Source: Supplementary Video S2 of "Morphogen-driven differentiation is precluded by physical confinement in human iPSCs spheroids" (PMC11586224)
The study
The authors form 3D spheroids from human induced pluripotent stem cells (HipSci line Hoik_1) and test how culture medium, the morphogen BMP4 and physical confinement in PEG hydrogels affect spheroid shape and germ layer markers.

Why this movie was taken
It is one of four videos, one per medium (E8, KSR + BMP4, E8 + BMP4, KSR alone), of free-floating, unconfined spheroids. This one should be KSR + BMP4 (50 ng/mL). Single cells (750 per well) were seeded in low-attachment V-bottom wells in E8 with ROCK inhibitor for 48 h, then the medium was changed. Single panel, transmitted light (brightfield), no fluorescent marker, 10x objective. The methods give one image per hour for 96 h; the file has 95 frames. No clock or scale bar is printed.

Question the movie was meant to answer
Do the size and outline of a spheroid change over time in this medium, and if so, when and how?

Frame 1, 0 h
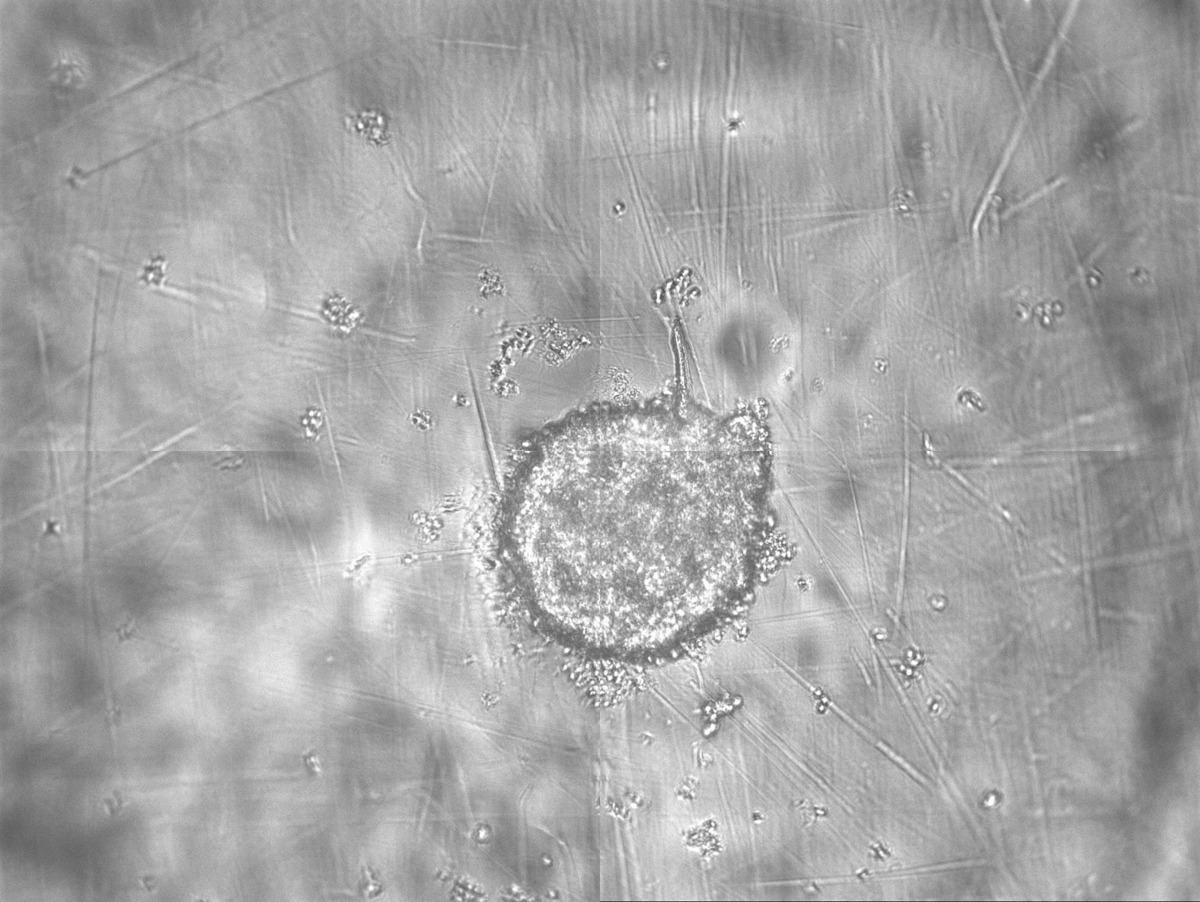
Human iPSCs that cannot attach to the well floor hold on to one another instead. E-cadherin junctions and the contractile actin cortex normally pull a few hundred such cells into a compact ball, while the ROCK inhibitor used at seeding spares single cells from dissociation-induced death and also relaxes that contractility. In other work, E8 (FGF2, TGF-β, insulin) keeps these cells pluripotent, whereas BMP4 acts through SMAD1/5/8 to push them toward mesoderm or extraembryonic-like fates, often with loosened epithelial junctions. The movie asks whether the switch to KSR + BMP4 alters how the aggregate grows and holds its shape.

At the start, aggregation has already succeeded: most cells sit in one nearly round, dense spheroid that scatters light, with a continuous rim and no visible lumen. Compaction looks incomplete, since a small shoulder breaks the circle on one side and the margin is studded with round, refractile cells, some in loose clumps. These, and the small clusters scattered over the well floor, are probably cells that died or never joined, though brightfield cannot separate the two. A thin strand links the spheroid to one such cluster; it may be cells or debris caught along a scratch in the plastic. Fate cannot be read here, only form.

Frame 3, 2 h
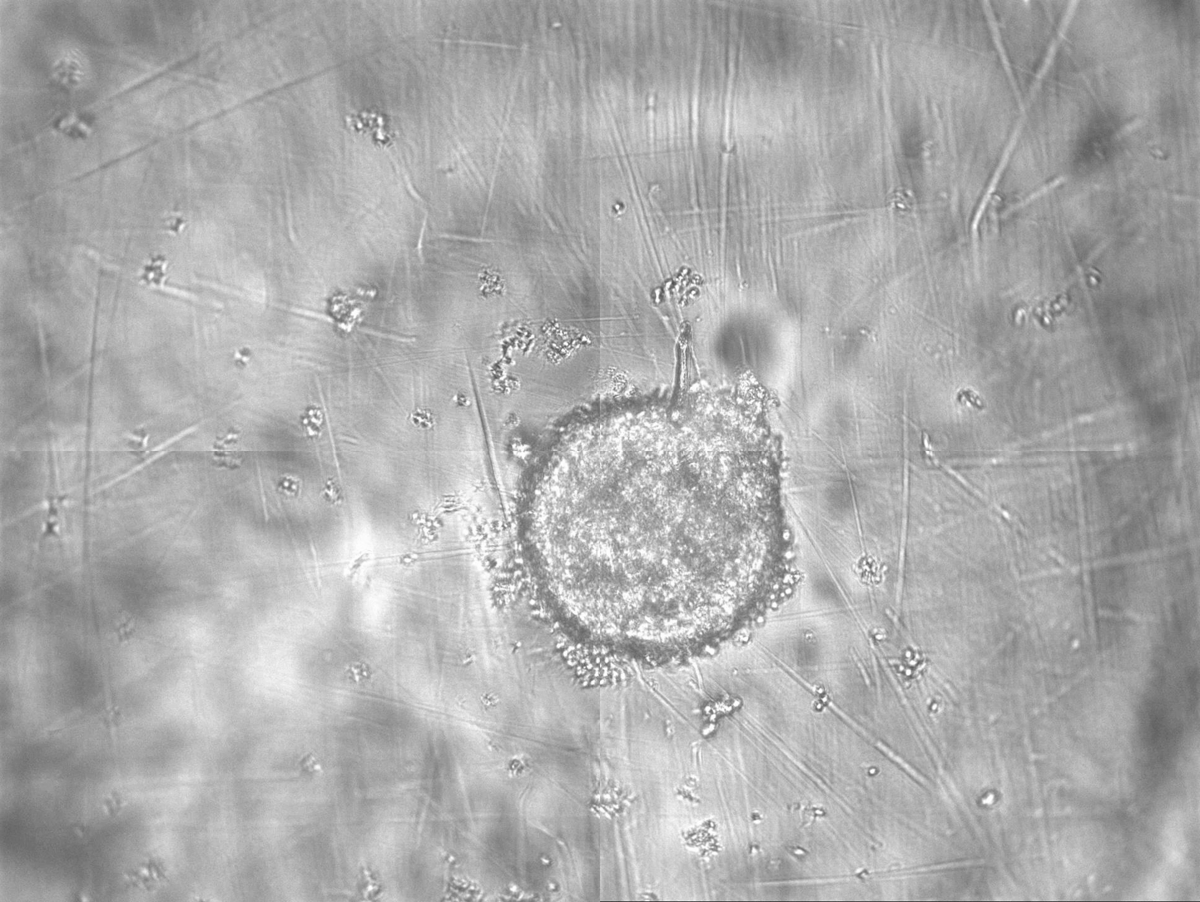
The spheroid is holding its mass together while its irregular side is being smoothed. The cleft between main body and shoulder has largely filled, so the shoulder now reads as a broad, blunt corner of the same tissue. Cells there are probably gaining E-cadherin contacts and being drawn in by cortical tension, which may be recovering if the ROCK inhibitor was washed out with the medium change. A small roll of this unanchored ball could also hide the cleft. Overall width barely changes, so there is no measurable growth, and two hours is too short to credit BMP4 with a shape response.

The whole aggregate has drifted sideways, leaving some round cells behind on its trailing side, so those were at most weakly adherent. The thin strand separated from its outlying cluster by 1 h and swung with its base still in the spheroid. That makes it a flexible tether of cells or debris rather than material fixed along a scratch, as I had allowed.

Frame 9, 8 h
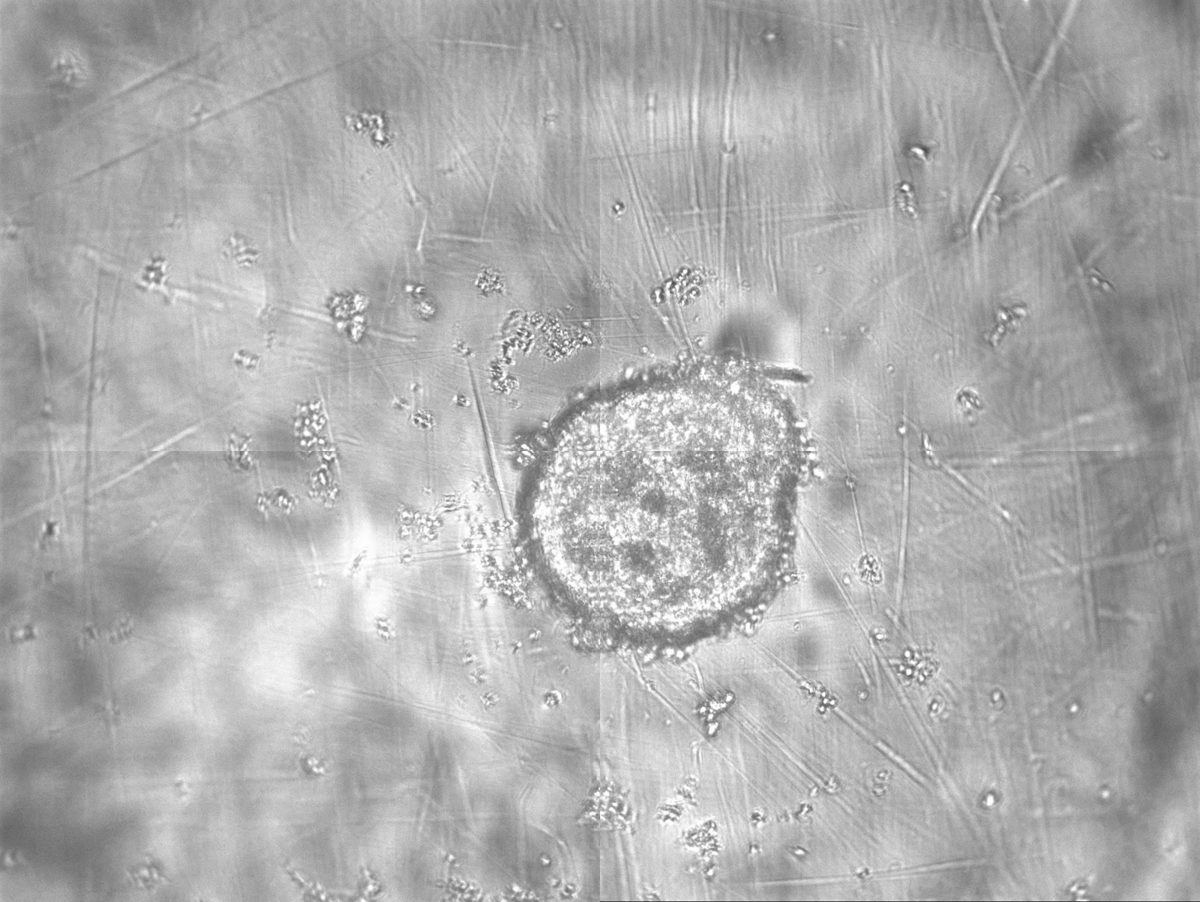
The spheroid is closing the cleft beside its shoulder into continuous tissue, but has not rounded the shoulder away, and it is beginning to enlarge. The former cleft is filled and the body is slightly egg-shaped, yet the dark rim that bounds the rest stays faint or missing over the shoulder, where coarse, loosely set cells reach the surface. Contacts are probably spreading there while cortical tension or packing still lags behind the rest of the margin. The interior pattern turns by only about ten degrees at a time in the plane, so the ball rocks gently, and a large roll is unlikely to explain the filled cleft. The compact body's silhouette is about 6% larger than at the start, which proliferation could account for, though merging of the shoulder or sagging of the ball would also broaden it.

Inside, darker patches have appeared since about 3 h and become more distinct. They may mark local differences in packing or thickness, dying cells, or small cavities; brightfield cannot establish a lumen or a BMP4-driven change in fate.

The clump of round cells along the lower margin has mostly gone, either shed or incorporated. The strand lay against the surface, then swung outward again near the bulge; keeping its slender form, it now looks more like a passive fibre than a cellular tether.

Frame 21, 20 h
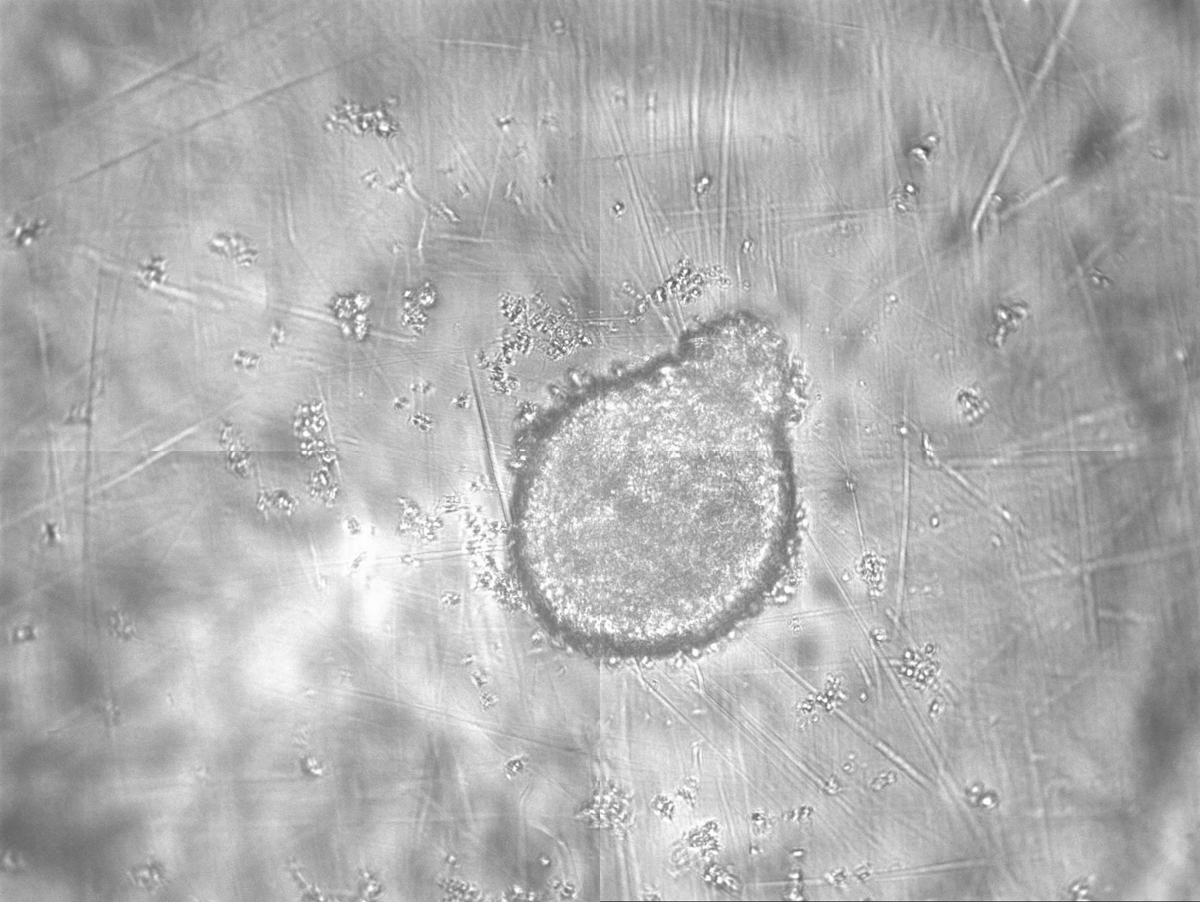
The spheroid is losing its single rounded outline: a lobe now projects where the shoulder was, at the stretch of margin that had kept only a faint rim. The corner sharpened by 10 h, and a notched lobe emerged between 12 and 14 h. By 18 h an arc marked its base; that boundary has since softened, though the notch remains.

Two hours is too short for division alone to build this lobe. The texture inside the body keeps its pattern across that step with almost no turning, so a roll of the whole ball exposing a hidden lobe is unlikely. Cells are probably moving outward where cortical tension or cohesion is weaker. The strand disappeared at the same step, so it either detached or was covered by the lobe. BMP4-driven loosening is possible but untested here.

The main body is growing as well. Its silhouette is about 13% larger than at 8 h, and it has added more area than the lobe has, which fits steady proliferation, although flattening would also broaden it. The internal dark patches faded to an even texture by 18-20 h, arguing against lasting cavities; denser packing or changed focal depth could explain this.

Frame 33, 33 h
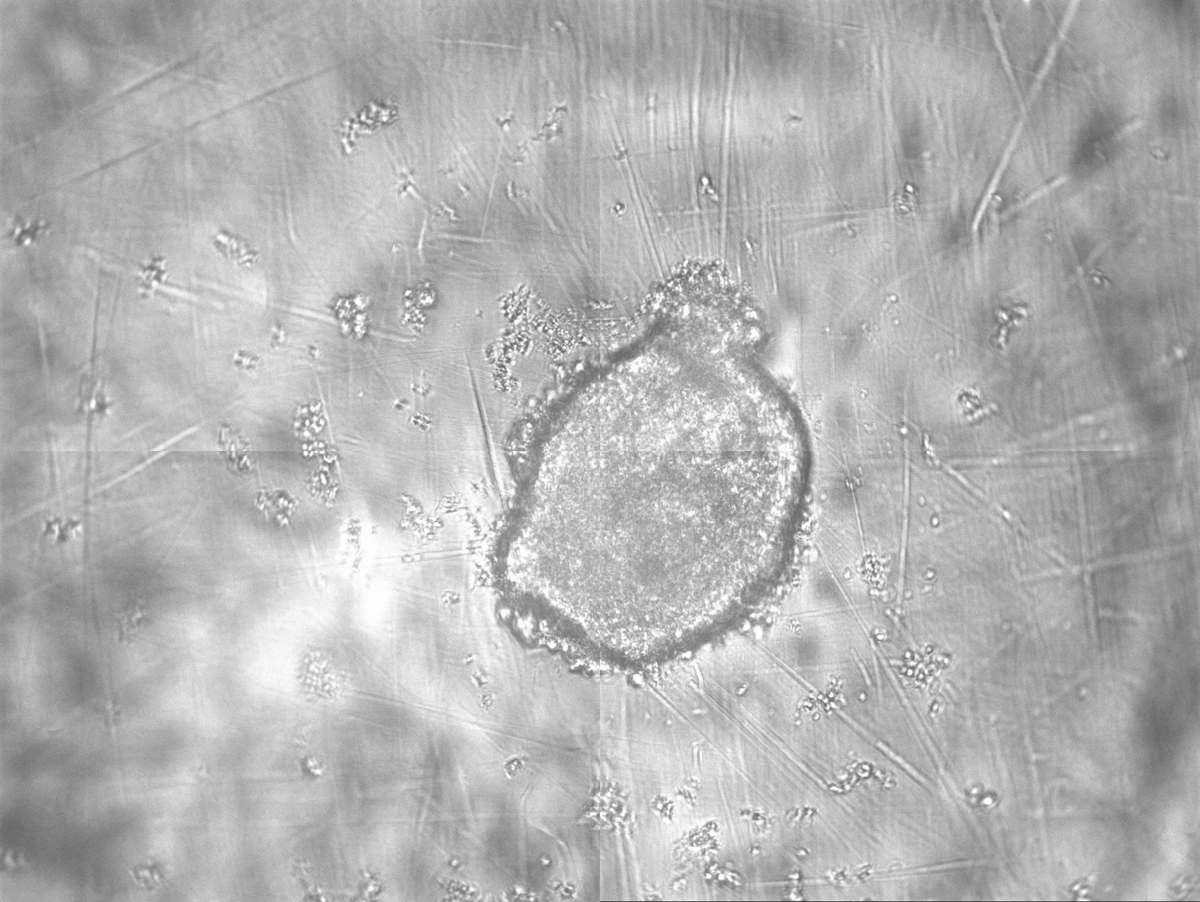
The spheroid is now both growing and losing its smooth outline at more than one place. Its main body's silhouette has enlarged by about 15% since 20 h, and nearly all of this is length: the long axis gains about 12% while the short axis hardly changes, so the ball is becoming oval. Continued division fits the added area, though flattening could contribute, and growth that adds length alone implies an uneven resistance to spreading. The first lobe has become a necked knob: an arc reappeared at its base by 22 h, and the body's dark rim later curved in beneath it. Its persistence as a distinct knob is further evidence against a simple roll.

The lobe's edge has turned ragged with round, refractile cells. Some may be loosening or dying, but the lobe also reached a loose clump on the well floor by about 25 h, so part of that cap is probably captured or overlapping debris.

On the opposite side, a corner appeared by 27 h and sharpened, and round cells then gathered along the adjoining indented margin. Uneven cortical tension or weakened cohesion could produce both sites; BMP4 might contribute, but brightfield cannot show that.

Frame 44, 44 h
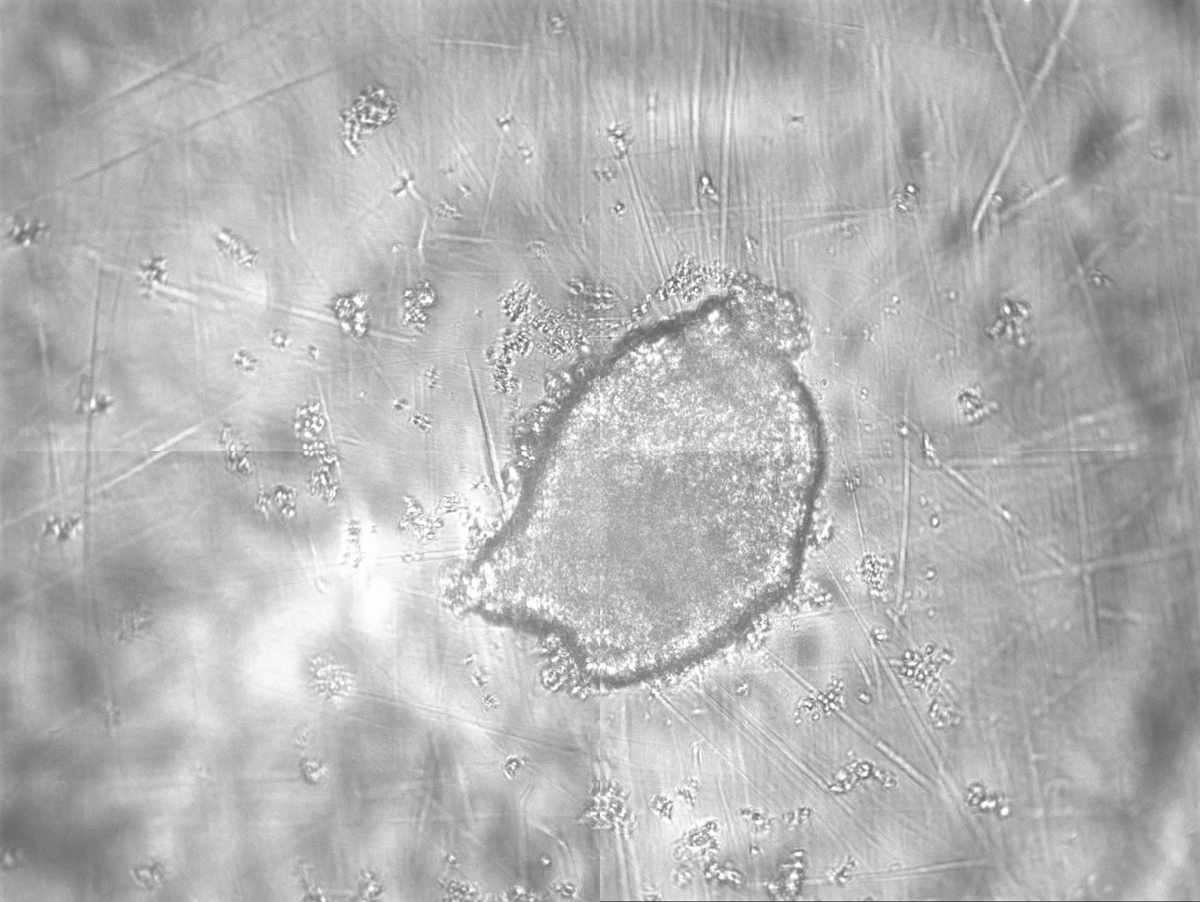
The spheroid is drawing one corner out into a point while its main body keeps growing. The corner opposite the lobe became a beak by 37-39 h, and its flanks turned concave. Meanwhile the body's silhouette gained about a fifth since 33 h, part of it the broadening base of the beak; the long axis lengthened by about 14% and the short axis by about 6%. Division probably supplies the added tissue, with flattening a possible contributor, but growth alone would not make a tip. Uniform surface tension would round off such a tip, so the cells there are probably held, crawling outward, or less contractile than their neighbours. The tip reached farther out while the opposite margin also advanced and the body's centre stayed almost still, so the body was not visibly pulled. The tip may still grip the plastic or attached debris, even in a low-attachment well. A second, smaller corner sharpened beside the indented flank by 44 h.

The original lobe has shifted sideways and projects less, while the body's dark rim has extended beneath it. Most of the ragged clump on its former outer side stayed behind, which supports overlapping floor debris over shed lobe cells. BMP4-driven loosening of cohesion remains possible but unmeasured.

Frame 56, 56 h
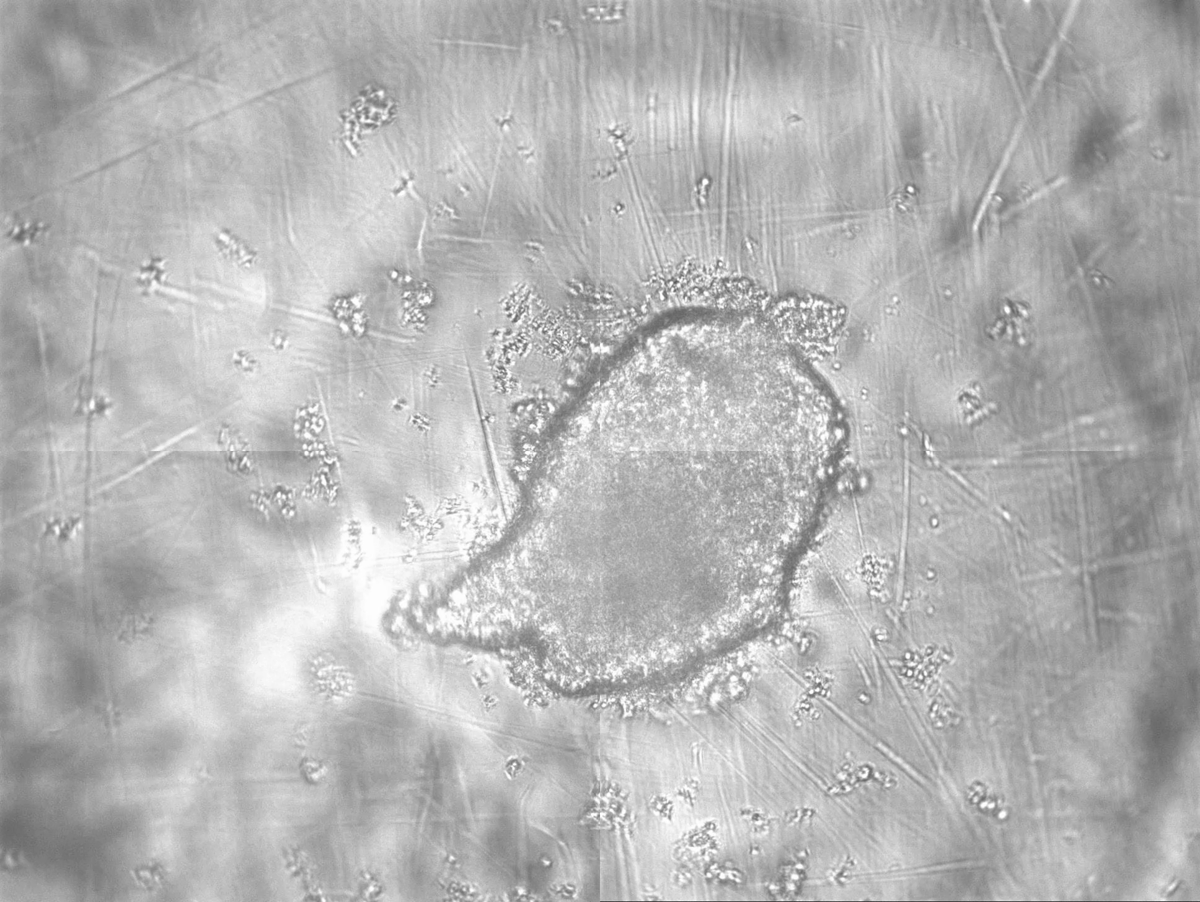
The spheroid is extending its beak into a long tapered protrusion while the main body enlarges by roughly a tenth, mostly along its long axis and without getting broader across its short one. The tip is less firmly anchored than a fixed grip on the plastic would imply: it hooked sideways by 48 h, swung back by 50 h, then advanced outward. A fixed attachment would not allow that swing, though brief, changing contacts with the plastic could. The end consists of bright, rounded cells without the body's dark rim, so its cells are probably less tightly packed and held. As the base fills into a continuous taper, cells may be flowing outward, or local division may be feeding it.

The original lobe is being excluded from the compact tissue. The dark rim had largely closed beneath it by 48 h, leaving a cap of round, refractile cells outside, probably poorly cohesive or dying. Small clumps also collect along the opposite flank, which has become slightly indented. This fits uneven cohesion, but BMP4's role remains unproven.

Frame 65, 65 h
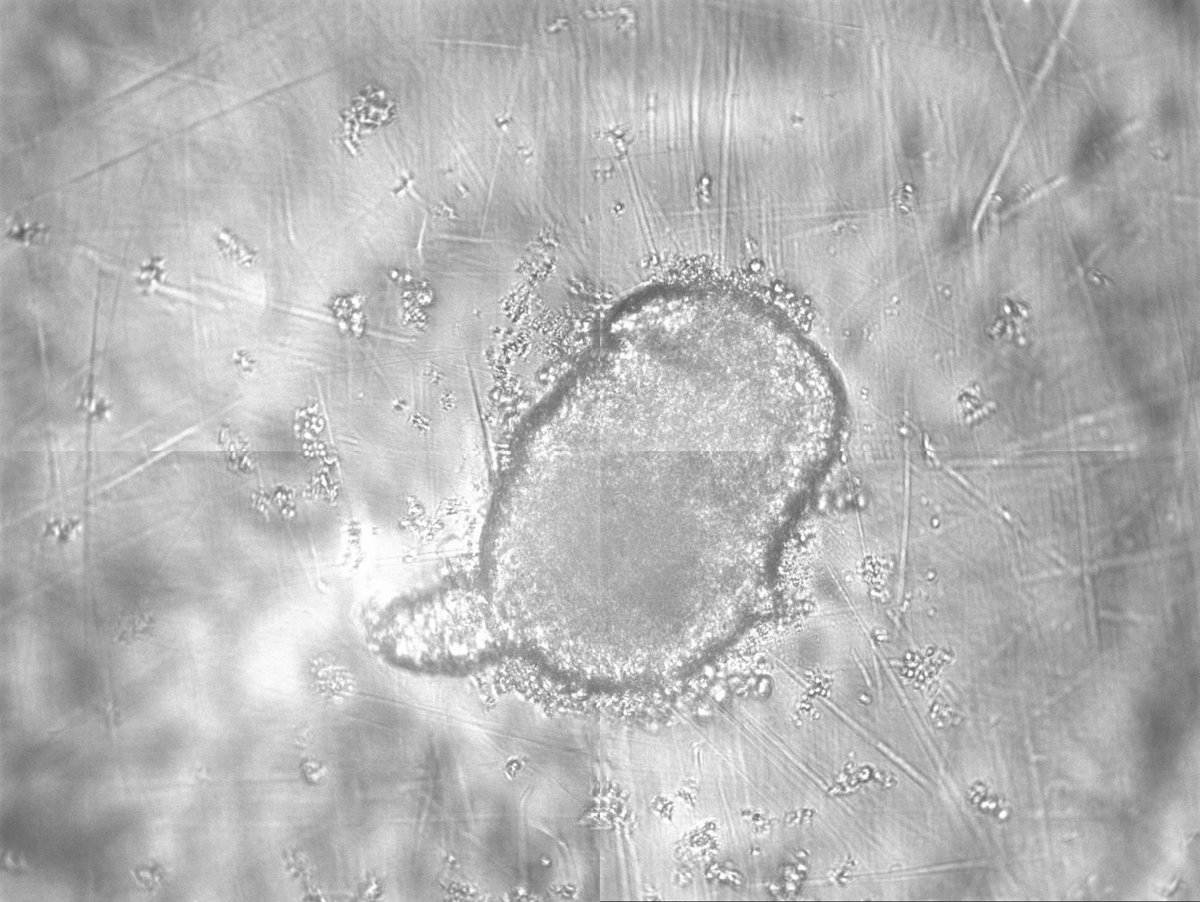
The spheroid is pinching its beak into a necked bud while the main body rounds up beside it, so the continuous taper I described at 56 h did not last. The notch beneath the beak deepened first, by 59 h. By 61-62 h the other flank had also drawn in, and by 65 h that once-concave flank bulges and the body's dark rim reaches the neck. The tip advanced only slightly, so this is mostly redistribution of tissue. Cortical tension and cohesion are probably rounding body and bud separately, though swelling of the body beside the beak could also create the neck.

The bud remains joined to the body through bright, coarse-textured tissue, probably more loosely packed, but now has a partial rim of its own. The main body enlarged modestly, consistent with division or flattening.

At the original lobe's site, the rim has advanced and the bulky cap has thinned to scattered round cells, which were shed, displaced or covered. A shallow step and internal dark crease nearby may mark another fold. Whether BMP4 drives this remains unknown.

